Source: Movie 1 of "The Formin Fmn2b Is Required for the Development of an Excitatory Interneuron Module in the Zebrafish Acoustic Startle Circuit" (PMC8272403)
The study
The authors ask what the cytoskeletal protein Fmn2b does in the developing zebrafish nervous system. They reduce it in embryos and examine behaviour after a mechano-acoustic stimulus, along with the related neural circuit.

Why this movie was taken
It illustrates the behavioural assay and its tracking code. It shows one 96 hpf wild-type larva. In the assay, the larva's head is held in agarose, the tail is free in buffer, and a solenoid taps the dish. There is no fluorescent marker. The methods give high-speed video at 640 frames per second; the code reads a time-stamp from each frame and reduces the fish to a skeleton of points. Four panels, left to right: camera image with the printed clock (apparently seconds, 3.208 to 3.445); white outline on black; white shape with blue marks; camera image with cyan marks along the body. The paper does not explain each panel or colour; they appear to be tracking steps. Axis numbers appear to be pixels; no scale bar. The tap time is not marked.

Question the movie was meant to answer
How do the larva's body and tail position change over time, if at all, and how well does the tracking follow them?

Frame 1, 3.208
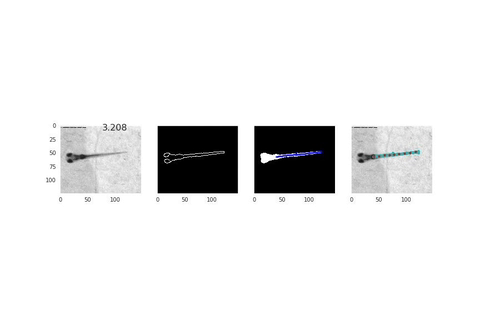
This 96 hpf wild-type zebrafish larva is a sensorimotor chain held by the head, with its tail left free to report the output. In larval zebrafish generally, a tap excites inner-ear hair cells, whose eighth-nerve afferents drive the paired Mauthner cells and related reticulospinal neurons in the hindbrain. Each Mauthner axon crosses the midline and runs down the spinal cord, exciting motor neurons and so the trunk muscle on the opposite side, while inhibition silences the other side. The result is a fast C-bend, usually within about 5-15 ms of the stimulus, followed by a counter-bend and swimming. Fmn2b belongs to the formins, which assemble actin, so its loss could plausibly affect how such neurons grow or connect; this unmanipulated larva shows only the normal behaviour.

At 3.208 s the axial muscles are producing no visible bend: the trunk and tail run nearly straight back from the two dark eyes, as expected if left and right sides are balanced at rest. One still frame cannot exclude a tap already given or a pass through the midline during a swim. The tracking points follow the free body from just behind the dark trunk spot, probably the swim bladder, to near the thin tail tip, a good starting fit.

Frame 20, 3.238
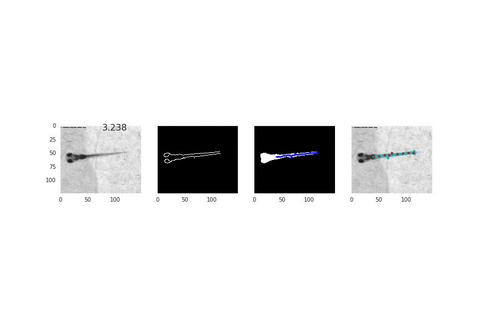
The larva's spinal motor system stays quiet for these 30 ms: the trunk and tail hold the same straight line behind the fixed head, with no bend on either side. That weakens the idea that 3.208 s caught a midline pass during a swim, because larval zebrafish generally beat the tail at tens of cycles per second and at least one sideways sweep should have shown. It also argues against a short-latency escape to a tap just before 3.208 s, though a slower response or no response remains possible. Left and right axial muscles are probably relaxed, with the Mauthner cells not yet driven to threshold.

What changes is the tracking. The traced tail ends slightly short, although the camera image shows the thin, transparent fin tip still in place, and a small mid-tail kink comes and goes near the background edge crossing the tail. These are fitting errors, and they set the noise above which a real bend must rise.

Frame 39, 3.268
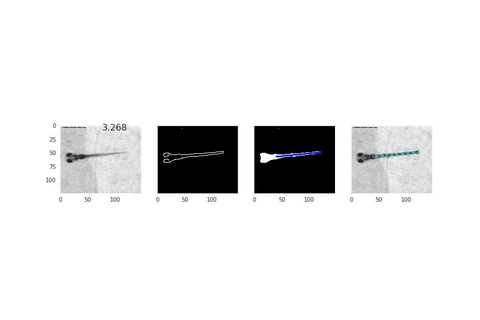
The larva's motor output stays silent for another 30 ms: the trunk and tail keep the same straight line behind the held head, so neither side's axial muscle is shortening enough to bend the body. The quiet period now spans about 60 ms, much longer than the usual 5-15 ms latency of a Mauthner-driven C-bend. If the tap came before 3.208 s, this larva did not make a fast escape to it. In other larval work, slower escapes begin tens of milliseconds after a stimulus, so one remains possible but less likely; more probably the tap has not come, or came only in the last few milliseconds. Stillness cannot show whether sensory or hindbrain neurons are active below the level that moves muscle.

The tracking reaches nearer the fin tip again and the mid-tail kink has largely gone while the body stayed still, which supports reading both as fitting noise.

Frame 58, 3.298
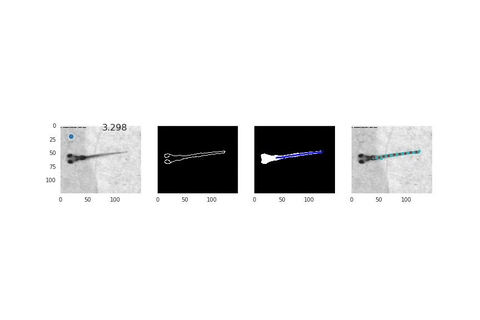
The larva is probably receiving its tap now, with no active bend yet. Up to about 3.294 s its body holds the same straight line; the held head first clearly moves at 3.297 s, and by 3.298 s it has jumped about 2 pixels sideways and slightly tailward, while the still-straight trunk and tail tilt a little. Because the agarose-held head itself moves and no local curve forms, I read this as the dish jolting the larva, with the free tail lagging in the buffer. The very start of a muscle-driven bend could look similar.

A dot printed beside the larva from 3.287 s, about 10 ms before the head moves, may mark the stimulus, perhaps the solenoid command rather than its impact, though its meaning is not given. If this is the tap, the earlier stillness was baseline. Hair cells, and perhaps the Mauthner cells, could be responding already, unseen here; a fast escape would be expected within the next several milliseconds.

Brief side spurs in the tracking near the tail at 3.289-3.294 s are fitting errors, but the points follow the tilted body well at 3.298 s.

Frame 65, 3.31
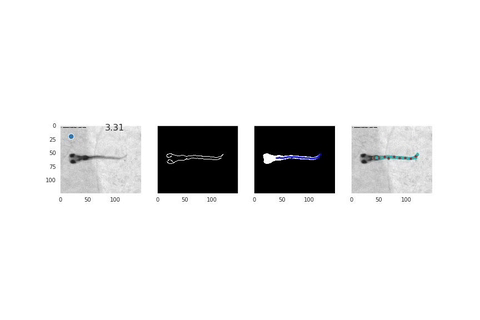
The larva is probably starting its active response, about 12 ms after the first jolt. Until about 3.308 s its trunk and tail mostly stay tilted to one side. A shallow S appears at 3.303 s, is sharpest at 3.305 s as the held head jumps back by several pixels, and has largely gone at 3.306 s, so it is probably the free body lagging behind a shaken head. The edge of the darker area around the head, probably the agarose, shifts too, which supports the tap reading and suggests the dish is still ringing. Then, within about 2 ms, most of the tail sweeps back toward the other side, and the thin tip lags, hooked the way it came.

Such a lag fits axial muscle shortening on one side and pulling the flexible tip through the buffer. The delay would suit a Mauthner-driven escape, but passive recoil from the dish could look similar; a deepening bend on that side would separate them.

At 3.306-3.308 s the outline loses one edge of the tail, yet the points still follow the body, and at 3.31 s they capture the hook.

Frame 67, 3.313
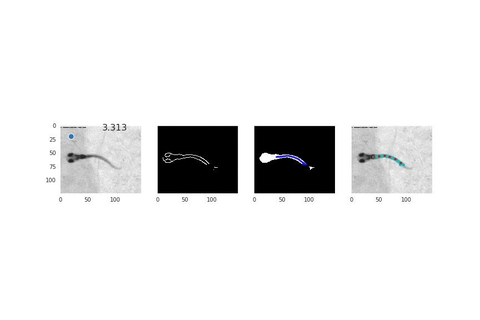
The larva is now making an active bend: axial muscle on the inner side of the curve is shortening and pulling the free trunk and tail into a smooth arc. Within about 3 ms the curve deepens toward the side where the sweep began, and the tip moves by about a fifth to a quarter of the body length. This makes passive recoil alone unlikely, although the head and background still shift, so some jolt remains mixed in.

The mid-trunk curves first while the tip still trails in a hook, and the arc then rounds out along the tail. Onset about 10-12 ms after the jolt suits the start of a Mauthner-type C-bend: head-restrained larvae hit by a water jet at the ear start theirs within 3-13 ms (PMC8503961). If the printed dot, rather than the jolt, marks when the stimulus reached the larva, the latency would exceed 20 ms and the match would weaken. Opposite-side motor neurons are probably inhibited, but movement alone cannot identify the hindbrain cells.

The points follow the arc well at 3.311 s. At 3.313 s the outline breaks near the thin tip and the points stop short, so tracking underestimates the tail's reach.

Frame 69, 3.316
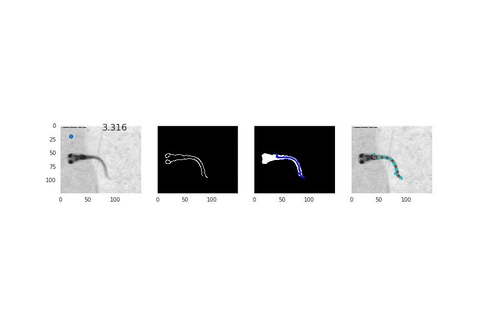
The larva's axial muscle is driving a strong one-sided bend, about 18 ms after the first jolt. Within 3 ms the far half of the tail swings from a shallow arc to nearly perpendicular to the trunk, and the tip travels roughly another quarter of the body length. Dish motion still shifts the head slightly, but cannot plausibly explain a curve this deep, so the active reading is now much firmer.

The curve nearly doubles in sharpness but stays centred about a third of the way along the free body, while the tip still trails in a hook. A bend that deepens in place, rather than running tailward, suggests muscle along much of the trunk is contracting almost together, as expected when a Mauthner axon excites motor neurons down the cord in quick succession. The lagging hook at the tip is probably drag from the buffer. Agarose keeps the head from turning, so the effort appears only in the tail. Speed and one-sidedness suit a C-bend, with the opposite side probably inhibited.

The outline is whole again at 3.314 s, so the points regain the tail; by 3.316 s spurs at the front and near the tip are fitting errors.

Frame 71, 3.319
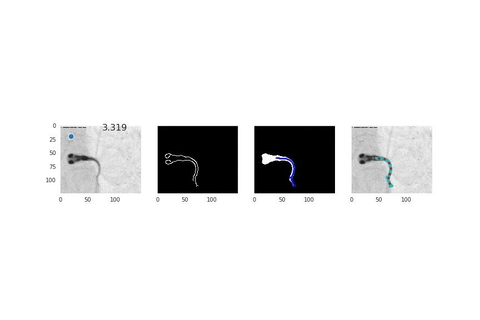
The larva is finishing the fast phase of the same one-sided bend about 21 ms after the first jolt, so its inner-side axial muscle is probably still active, with momentum helping to carry the tail. In 3 ms the far tail swings from nearly perpendicular to the trunk to about 20 degrees past it, curving back toward the head. No counter-bend has begun, as expected if the opposite side remains inhibited.

The sharpest curve stays about a third of the way along the free body and keeps tightening, which again fits much of the trunk being recruited almost together.

By 3.319 s the tail has also run into the edge of the darker area around the head, probably the agarose that holds it. The outward hook at the tip was still clear of that edge at 3.318 s, as water drag would leave it, but now the faint tail end turns and lies along the edge. The bend may therefore be meeting a solid stop. The points capture the main arc, while the lost inner edge at 3.318 s and the spur at 3.319 s make tip position unreliable.

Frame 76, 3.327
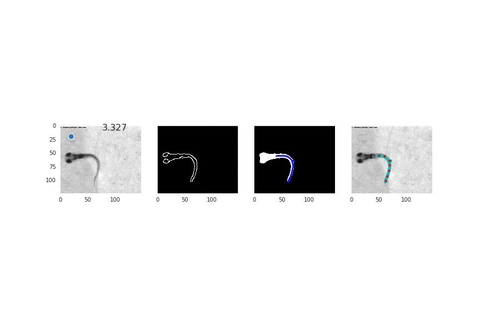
The larva has reached, or nearly reached, the peak of its C-bend and is holding it. The far tail swung through about a right angle in the previous 8-10 ms, but in these 8 ms it stays roughly perpendicular to the front trunk or slightly past it, curved to the same side. The small changes in angle are no larger than the head's continuing shake and the fitting noise, so 3.319 s was the end of the fast phase.

Throughout this hold the thin tail end lies along the edge of the darker area, probably the agarose, bent outward where it meets it, and does not visibly push past. The agarose may therefore be stopping the tail, with inner-side muscle still pressing it there. Body stiffness opposing the muscle could also set the limit, but water drag cannot hold a tail that is hardly moving. Opposite-side motor neurons are probably still inhibited or not yet recruited; fading muscle force could look the same until the tail starts back, and no counter-bend is visible.

At 3.327 s the fit stops slightly short and misses the outward turn at the tip, which the camera image still shows. Spurs near the swim bladder and outer curve are fitting errors; the points still capture the main arc.

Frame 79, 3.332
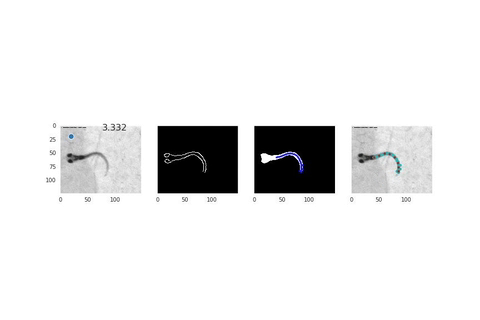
The larva is leaving its C-bend and starting the counter-bend, about 30-34 ms after the first jolt. The held posture changes little until 3.329 s. Then, within about 3 ms, the trunk just behind the swim bladder curves toward the opposite side while the far tail stays bent the original way, making an S. The main bend moves tailward and the tip starts back.

Elastic recoil and water drag probably help, but they would mainly straighten the body. A reversed curve at the front suggests that opposite-side axial muscle is now contracting, with inhibition there lifted and the first side's drive fading. Head-to-tail order is typical of larval swimming, where spinal circuits activate successive segments with a delay, so this may be the first stroke of the swim phase. Small head shifts continue but cannot account for the reversal.

The points follow the S well. The spur near the swim bladder at 3.329 s is brief, and by 3.332 s the points bunch near the tip and the fit stops short of the faint tail end.

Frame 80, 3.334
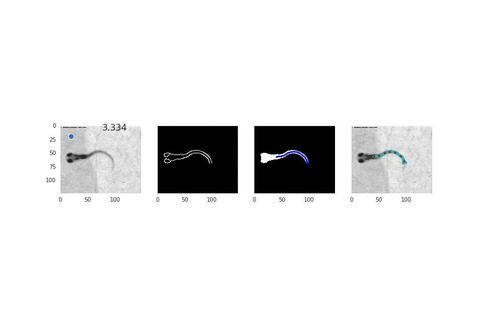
The larva's counter-bend is passing down the body, only about 2 ms after it appeared behind the swim bladder. The reversed curve there has sharpened and moved slightly tailward, and the crest of the original C-bend has shifted tailward by roughly a tenth of the body length or less. The far tail is opening out: it ran nearly perpendicular to the trunk, and it now slopes back obliquely while still curved to the first side.

Because both curves move in the same direction, this supports a head-to-tail wave, with opposite-side axial muscle probably contracting in front as first-side drive fades behind. Elastic recoil and water drag probably shape the trailing tail, and movement alone cannot separate their share from muscle force. The held head barely moves, so dish motion is not the cause.

The points follow the S, but they bunch where the outline ends, well short of the faint tail end in the camera image. The tracked tip therefore exaggerates how far the tail has returned.

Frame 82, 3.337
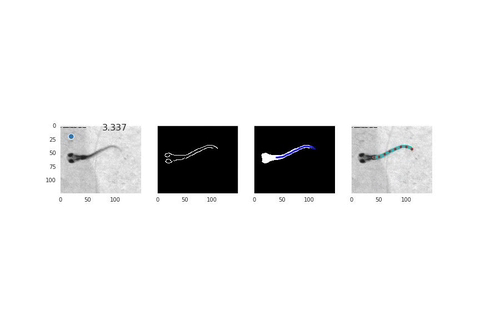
The larva's counter-stroke has carried the tail across the body axis about 39 ms after the first jolt. At 3.334 s the faint tail end still lay on the C-bend side; by 3.337 s the middle trunk slants to the other side and the tip has followed it across. Elastic recoil alone should bring the body only toward straight, and water damps overshoot, so this crossing strengthens the case for active shortening of opposite-side axial muscle, with momentum probably helping.

The crest of the old C-bend runs tailward by about a quarter of the body length in 3 ms, faster than before, leaving only a shallow hook near the tip. The reversed curve stays mostly just behind the swim bladder, with straighter trunk between. That uneven progress suggests front muscle is swinging the tail while drag holds back the tip, as well as any head-to-tail activation.

At 3.335 s one tail edge is lost and the points step sideways; by 3.337 s they follow the S nearly to the tip.

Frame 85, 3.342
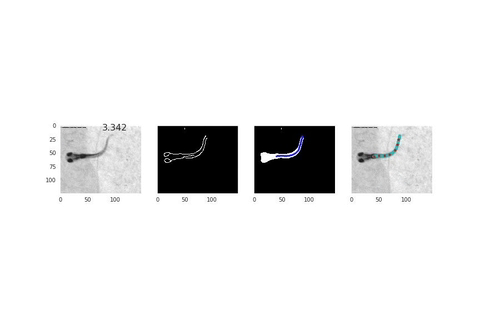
The larva's counter-bend has grown into a full, deep bend about 44 ms after the first jolt, so the axial muscle opposite the C-bend is almost certainly shortening strongly. In 5 ms the far tail swings from a shallow slant to nearly perpendicular to the trunk, and the tip moves by roughly 30% of body length. Elastic recoil and momentum could not plausibly build a curve this deep away from the midline. The first side's motor neurons are probably now inhibited, reversing the earlier left-right imbalance.

The reversed curve, mostly behind the swim bladder at 3.337 s, now peaks in the mid-tail while the front trunk straightens. The old hook shrinks to a trace at the tip, which supports a head-to-tail wave with a drag-delayed end.

The printed dot vanishes by 3.338 s while the tail is still swinging, so it does not mark movement; a stimulus window remains possible. The outline collapses to one line at 3.338-3.34 s, yet the points follow the curve, stopping slightly short of the tip.

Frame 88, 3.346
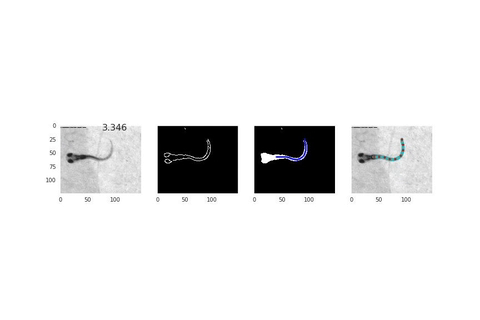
The larva is starting to bend back toward the original C-bend side, about 48 ms after the first jolt, so its spinal circuits are probably now alternating left and right as in swimming. The middle trunk, nearly straight at 3.342 s, slopes toward that side by 3.345 s and more clearly by 3.346 s. The counter-bend persists behind it, its crest moving tailward by roughly a tenth of the body length.

First-side axial muscle is probably contracting again in front while opposite-side drive fades there. Elastic recoil may help unbend the trunk, but would not readily curve it past straight. The far tail stays roughly perpendicular and its end now curls slightly headward, probably from the arriving wave and water drag. This reversal follows the previous one by about 13 ms, implying a rhythm near 35-40 Hz if it continues, plausible for larval swimming.

The mid-tail and swim-bladder spurs at 3.343 s are fitting errors; by 3.346 s the points follow the new S well.

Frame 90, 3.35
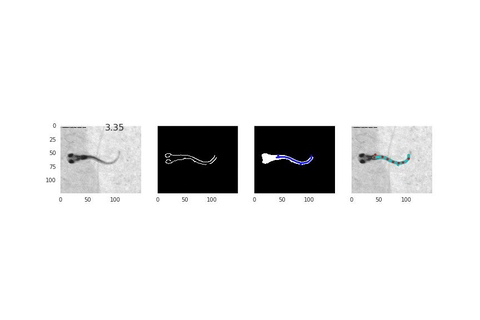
The larva's new stroke toward the original C-bend side is now passing down the body, about 52 ms after the first jolt. In 4 ms the front and middle trunk slant more steeply to that side, and the old counter-bend's crest moves tailward by roughly a tenth of the body length. The far tail opens from perpendicular to oblique, its end swinging through about a quarter of the body length without yet crossing the body axis.

The curve behind the swim bladder sharpens while the one behind it flattens and moves back, repeating the earlier reversal with sides swapped. That supports true left-right alternation, with first-side muscle probably shortening progressively from front to back and opposite-side drive fading. Elastic recoil and drag probably help unbend the tail. The headward curl at the tip has gone, so it was brief.

The points follow the S well at 3.348 s. At 3.35 s, spurs near the swim bladder and crest are fitting errors, and the trace stops short of the faint tip, understating its remaining deflection.

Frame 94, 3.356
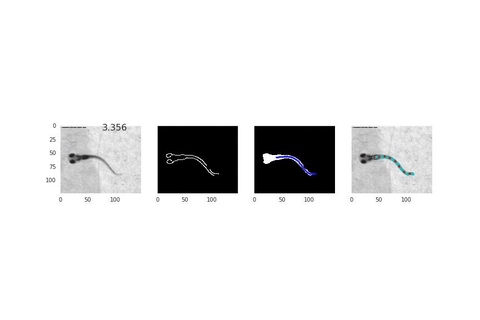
The larva's third stroke has carried the whole tail across the body axis to the original C-bend side, about 58 ms after the first jolt. The tip has just crossed by 3.351 s and slows by 3.356 s after moving roughly 40% of body length in 6 ms. The trunk curve deepens and shifts tailward, while the old counter-bend shrinks to a small hook at the tip. First-side axial muscle is probably still shortening progressively down the body, with drag holding back the tip; recoil alone would not build a new bend beyond straight.

The previous crossing was about 14 ms earlier, so the tip beats near 35 Hz, in line with the 35-40 Hz estimate from the front trunk. Both fit alternating spinal output, but one half-cycle is a rough measure.

At 3.351-3.353 s the outline breaks and the points omit the far tail, so the tracked end lies in the mid-tail, deeper into the stroke than the true tip. They recover it by 3.354 s.

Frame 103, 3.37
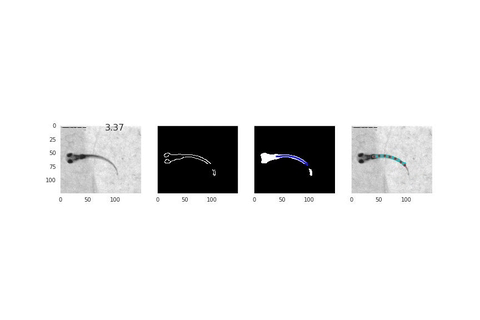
The larva is completing its third stroke more slowly than the earlier ones, about 72 ms after the first jolt, so left-right alternation is probably slowing. The outward hook at the tip is gone by about 3.365 s, leaving a single arc to the original C-bend side. By 3.37 s the front trunk has flattened and the sharpest curve lies in the far tail, consistent with the bend passing tailward as front muscle drive fades. The tip moves only about 10% of body length in 14 ms, partly because the dish still shifts.

No reversed curve has clearly formed behind the swim bladder, although 25 ms have passed since the last reversal; the previous interval was 13 ms. My 35-40 Hz estimate therefore does not describe a sustained rhythm. Elastic recoil or early opposite-side contraction could also flatten the trunk.

At 3.364 s and 3.367-3.37 s the outline breaks and the points omit the far tail, understating its bend; they recover it briefly at 3.365 s.

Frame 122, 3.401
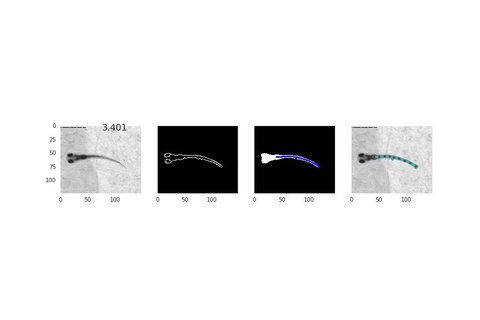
The larva has probably stopped swimming, and its free tail is drifting back toward straight about 103 ms after the first jolt. Over these 31 ms the bend toward the original C-bend side opens steadily and the far tail goes from hanging steeply to a shallow slant. The tip moves only about 15-20% of body length, against roughly 40% in 6 ms during the third stroke.

No reversed curve forms behind the swim bladder, so there is no sign of a fourth stroke, and early opposite-side contraction at 3.37 s now looks unlikely; alternation had probably ended rather than merely slowed. Motor neurons on both sides are probably falling silent, leaving elastic recoil of the body and axial muscle to straighten the tail against water drag. Fading first-side tone could slow the return, or weak opposite-side activity could assist it; movement alone cannot separate these.

The outline is whole again from about 3.38 s, so the points follow the tail almost to its tip. The small mid-tail spur at 3.401 s is a fitting error.

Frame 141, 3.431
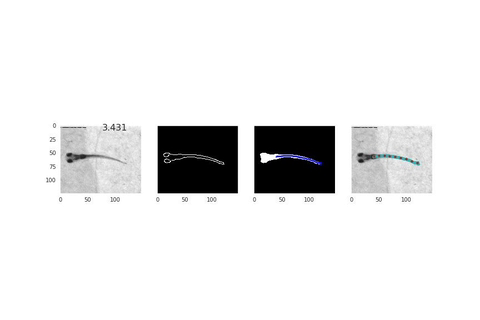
The larva is still at the end of its response, with the tail settling slowly toward straight about 133 ms after the first jolt. The bend toward the original C-bend side opens a little more, and the tip moves only about 5% of body length in 30 ms, against roughly 15-20% in the previous 31 ms. A return that slows as the curve shrinks is what passive recoil predicts, because the elastic force falls as body and muscle unbend against water drag.

No reversed curve forms behind the swim bladder, so the larva makes no fourth stroke, and motor neurons on both sides are probably quiet. The body is not yet as straight as before the tap. Incomplete recoil would explain that, but weak lingering tone in first-side axial muscle could too.

The points follow the free body nearly to its tip. The spur near the swim bladder at 3.426 s comes and goes without body movement, so it is a fitting error.

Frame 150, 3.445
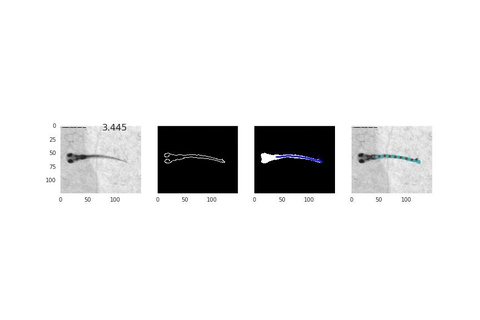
The larva ends the movie nearly still, about 147 ms after the first jolt, with its swim circuits probably quiet. Its tail keeps a shallow bend toward the original C-bend side. The tip eases toward straight by only about 2-3% of body length in 14 ms, close to the fitting noise and to the roughly one-pixel shift of the head. The slow settling still suits passive recoil, but the larva never regains its pre-tap straightness here, so weak first-side muscle tone remains possible.

The whole response is therefore about 90 ms of stillness, a bend 10-12 ms after the jolt, a counter-bend, one further stroke, and a slow return. That sequence and latency suit a Mauthner-type escape followed by brief alternation, though one larva's tail cannot identify the neurons.

The points follow the main curves but are least reliable at the thin tail end, where forks again come and go without body movement.

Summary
In larval zebrafish generally, a tap excites inner-ear hair cells, whose afferents drive Mauthner and related hindbrain neurons. These neurons excite spinal motor neurons and trunk muscle on one side while inhibition silences the other. Here only the muscle output is visible. The larva's tail stayed straight from 3.208 to about 3.294 s. At 3.297-3.298 s its held head jolted, probably from the tap. The larva's active bend began at about 3.308-3.31 s and deepened in place through 3.319 s, as if much of the trunk contracted almost together. It held a C-shape until about 3.329 s, with the tail end lying along what is probably the agarose edge until about 3.327 s. Its trunk then reversed behind the swim bladder (3.332 s), and the counter-bend carried the tail across the body axis by 3.337 s. The trunk reversed again at about 3.345 s, and this third stroke brought the tip back across by 3.351 s. These later curves moved tailward, as expected from head-to-tail muscle activation shaped by water drag. No fourth stroke followed; the tail settled slowly, probably by elastic recoil, and kept a shallow bend at 3.445 s.

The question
The movie answers the first part clearly for this larva: its free tail goes from straight (3.208 s) to a one-sided bend (3.313-3.329 s), a counter-bend (3.334-3.342 s), one more stroke (3.35-3.356 s) and a slow return (3.37-3.445 s), while its head shifts only slightly. Tracking follows the main curves well but is only partly reliable at the thin tail end. It stops short at 3.313 and 3.334 s, omits the far tail at 3.351-3.353 s and 3.367-3.37 s, and adds spurs at 3.35 s. Latency is only inferred: about 10-12 ms from the head jolt, which fits the 3-13 ms of head-restrained larvae (PMC8503961), but over 20 ms from the unexplained dot printed at 3.287 s. One wild-type larva cannot show what Fmn2b does.

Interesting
1. The larva held its C-bend for about 8-10 ms before reversing, with its tail end lying along what is probably the agarose edge for most of that time. The agarose may have stopped the tail, or prolonged inhibition of the opposite side, or muscle force balancing body stiffness, could set the pause. The pause is fairly certain, its cause is not. Clearing more agarose beside the trunk would test the first; paired left and right motor nerve recordings, with glycine receptors blocked, the second.

2. The larva's alternation ended abruptly after three strokes, with front-trunk reversals only about 13 ms apart. Hindbrain drive may have been brief, or holding the head may have altered sensory feedback. The ending is clear, the reason is a guess. Comparing free and held larvae, and fictive swimming in paralysed ones, would separate these.

3. The larva stayed slightly bent toward its first side about 90 ms after the last fast stroke. This could be unfinished passive recoil or lingering muscle tone; I lean weakly toward recoil. Longer recording, electromyography, and releasing a bent tail in a paralysed larva would distinguish them.

